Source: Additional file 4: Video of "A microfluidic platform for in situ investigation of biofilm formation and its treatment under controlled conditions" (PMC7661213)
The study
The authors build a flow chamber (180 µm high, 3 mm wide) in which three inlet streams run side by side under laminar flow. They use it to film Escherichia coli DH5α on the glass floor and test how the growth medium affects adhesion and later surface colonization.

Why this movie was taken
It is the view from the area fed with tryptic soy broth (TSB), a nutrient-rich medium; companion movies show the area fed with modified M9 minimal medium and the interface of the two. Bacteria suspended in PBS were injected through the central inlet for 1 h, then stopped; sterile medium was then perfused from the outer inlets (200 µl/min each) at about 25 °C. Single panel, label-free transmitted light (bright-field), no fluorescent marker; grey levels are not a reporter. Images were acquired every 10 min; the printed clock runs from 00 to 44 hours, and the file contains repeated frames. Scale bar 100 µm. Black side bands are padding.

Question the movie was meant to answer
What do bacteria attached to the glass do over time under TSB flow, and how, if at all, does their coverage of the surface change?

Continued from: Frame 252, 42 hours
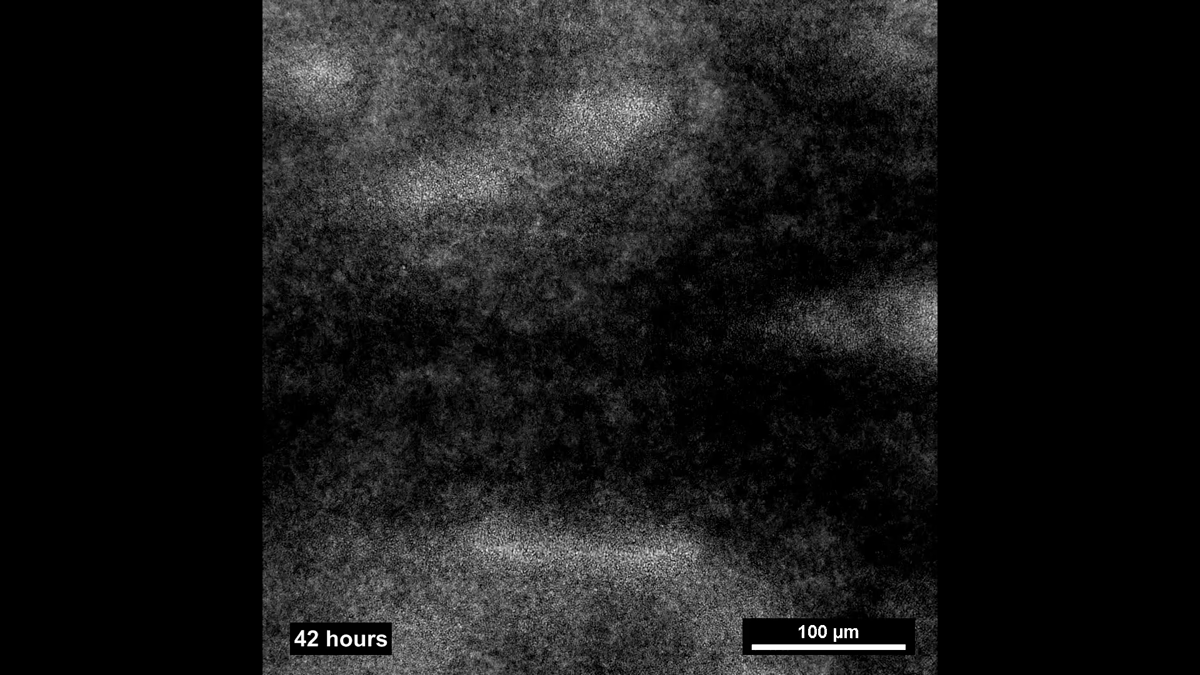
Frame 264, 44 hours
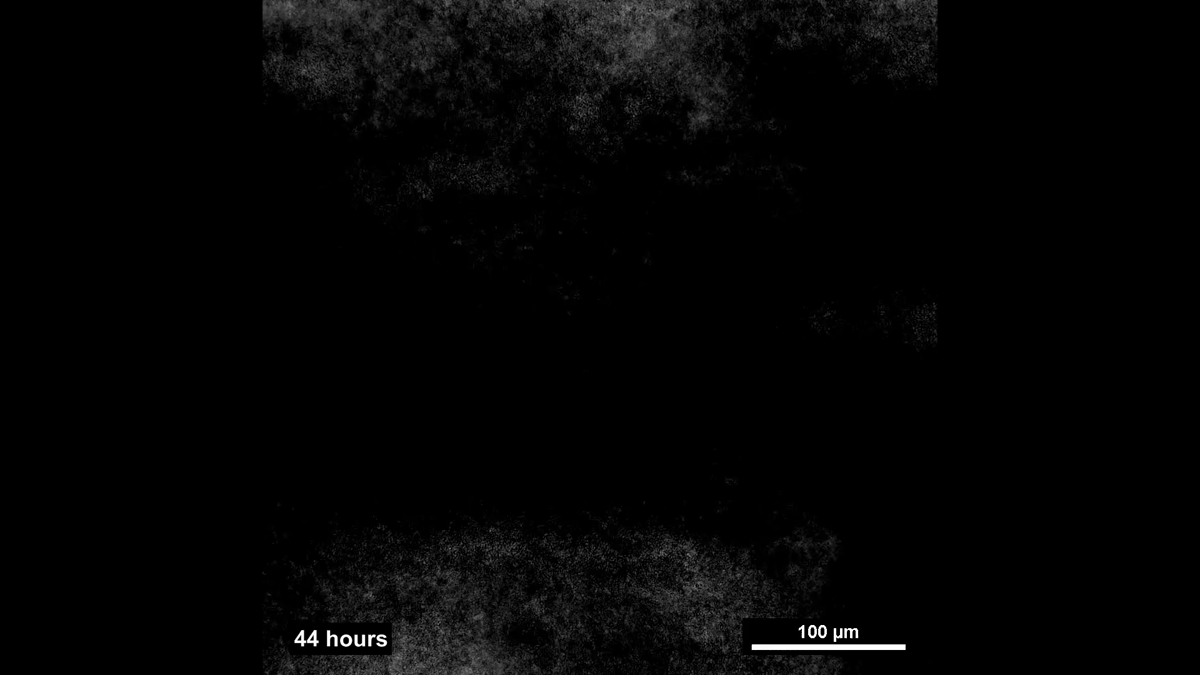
The attached population is still adding biomass faster than it loses it, and over most of the field the mat now dims the light to the black end of the image. The dark zone spreads steadily from the band below the centre and from the upper-right mat until the two join by about 43 hours. The former lanes then dim almost as far. The thinnest cover now lies along the top and bottom of the field, so upward growth is overwriting the founders' pattern noted at 42 hours. The patches of the central band that had stalled also turn black, so any loss there was temporary or outweighed by growth.

Dimming is uneven, which argues against a lamp change alone. So does the study's companion movie of the TSB-M9 interface: at the same clock time, bare glass on its M9-fed side is within about 1% of its starting brightness while its TSB-fed side darkens. Cells in suspension or on the opposite wall could contribute, because bright-field sums the whole light path. No patch reopens to glass, though loss within black areas would be hidden. Over 44 hours in TSB, sparse survivors grew into complete, probably multilayered cover; matrix remains unshown.

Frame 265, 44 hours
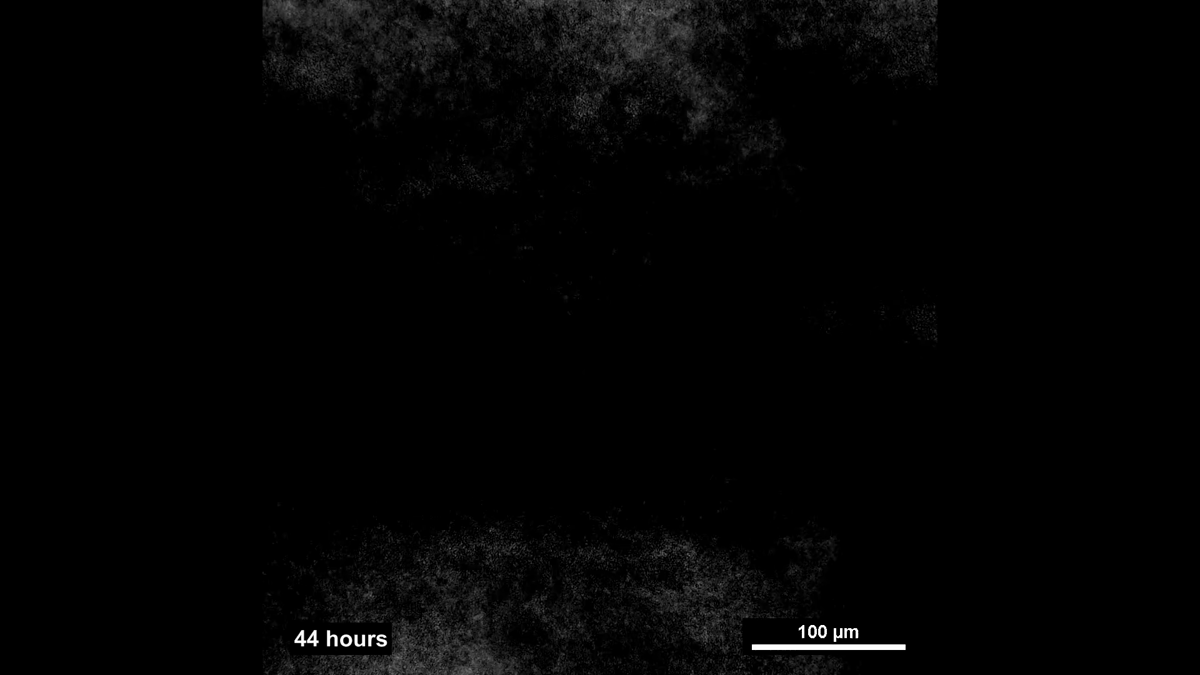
The mat is still thickening, with no sign of a pause in this single ten-minute step. Light through the field falls by about a fifth, the same pace as in the preceding steps, and the black zone grows as the top and bottom margins and the last remnant of the lane right of centre dim further. Continued growth with most daughters retained explains this best, although a fall of a fifth in transmitted light is not a rise of a fifth in cell number: deep, strongly scattering layers dim the image steeply.

One patch goes the other way. Toward the upper right, an area roughly 30 µm across lets slightly more light through. So local a change, within a fraction of a generation time, probably reflects loosely held upper cells shifting or being shed, though altered light scatter could look similar. The patch stays very dim, so it is not a tear down to glass.

Gain therefore exceeds loss overall, but not everywhere at each moment. Where the image is black, neither growth nor loss can be followed.

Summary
Adhesion, division, shear loss and resettling set how many E. coli DH5α hold the glass; in this movie growth under TSB won. At 00 hours about 300 separate rods were attached. By 05 hours about two-fifths of those sites were empty, while survivors founded loose, flat microcolonies, the fastest doubling roughly every 1.5 h and most more slowly. From 11 to 17 hours colonies extended mainly rightward, probably downstream, as daughters trailed away and resettled; they fused into bands with bare lanes between. Upstream edges hardly moved.

From about 19–20 hours colony cores turned grainy, probably as crowded cells were pushed off the glass. Shed cells and advancing margins filled the lanes: about four-fifths of the glass was covered at 28 hours, nine-tenths at 33 and 98–99% at 39. Cover closed by about 41–42 hours. Biomass kept accumulating: by 44 hours the middle of the field was black, and by about 46 hours all of it. The clock runs on to 63 hours, but those frames stay black and show neither growth nor loss. Small patches that briefly cleared from about 41 hours suggest that upper cells shift or leave. Matrix was never visible.

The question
Under TSB flow, some attached cells leave early, but survivors multiply in place, spread mainly along the flow and cover the whole field. The movie answers the coverage question clearly: sparse singles at 00 hours, separate bands at 17, a nearly continuous mat at 33, only small openings at 39, and none by about 42 hours. I saw no patch tear down to glass.

It answers how this happens only partly. Ten-minute frames do not track every daughter, so division, resettling and detachment rates remain inferred. The darkening at 39–44 hours supports thickening, but bright-field shows neither height, matrix nor viability. Lamp failure is unlikely: in the companion interface movie, bare glass on the M9-fed side keeps its brightness to within about 1% at 44 hours while the TSB-fed side darkens. That contrast also points to the medium as the cause, which this one TSB field cannot establish by itself.

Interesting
1. Colonies keep nearly fixed upstream fronts while scattered cells fill the glass downstream. Flow probably carries shed daughters to new sites, so early founders determine where the bands form. I am fairly confident of the pattern, less of the mechanism. Reversing the flow and tracking sparse fluorescent cells would test it.

2. Founders fare unequally: many disappear by 05 hours, some stay unchanged, and a few found large colonies. The initially most crowded side gains almost no cell area by then, so starting density does not predict success. Attachment along the cell's length rather than at a pole, fimbriae or viability might decide this. The differences are clear; the cause is a guess. Tracking lineages with adhesion and viability reporters, and testing a fimH mutant, could separate these.

3. Filaments many cell lengths long appear from about 7–8 hours; one lengthens from about 10 µm at 08 hours to nearly 30 µm at 22 without visible separation. Division may be delayed by stress, or daughters may stay joined. The usual SOS route is an unlikely cause: it needs RecA to relieve LexA repression (PMC2605550), and DH5α-type strains carry recA1 (PMC5105096). Elongation is fairly certain, its cause unknown. Membrane and DNA stains with FtsZ imaging, and the same flow run with a recA+ relative, would help distinguish these.

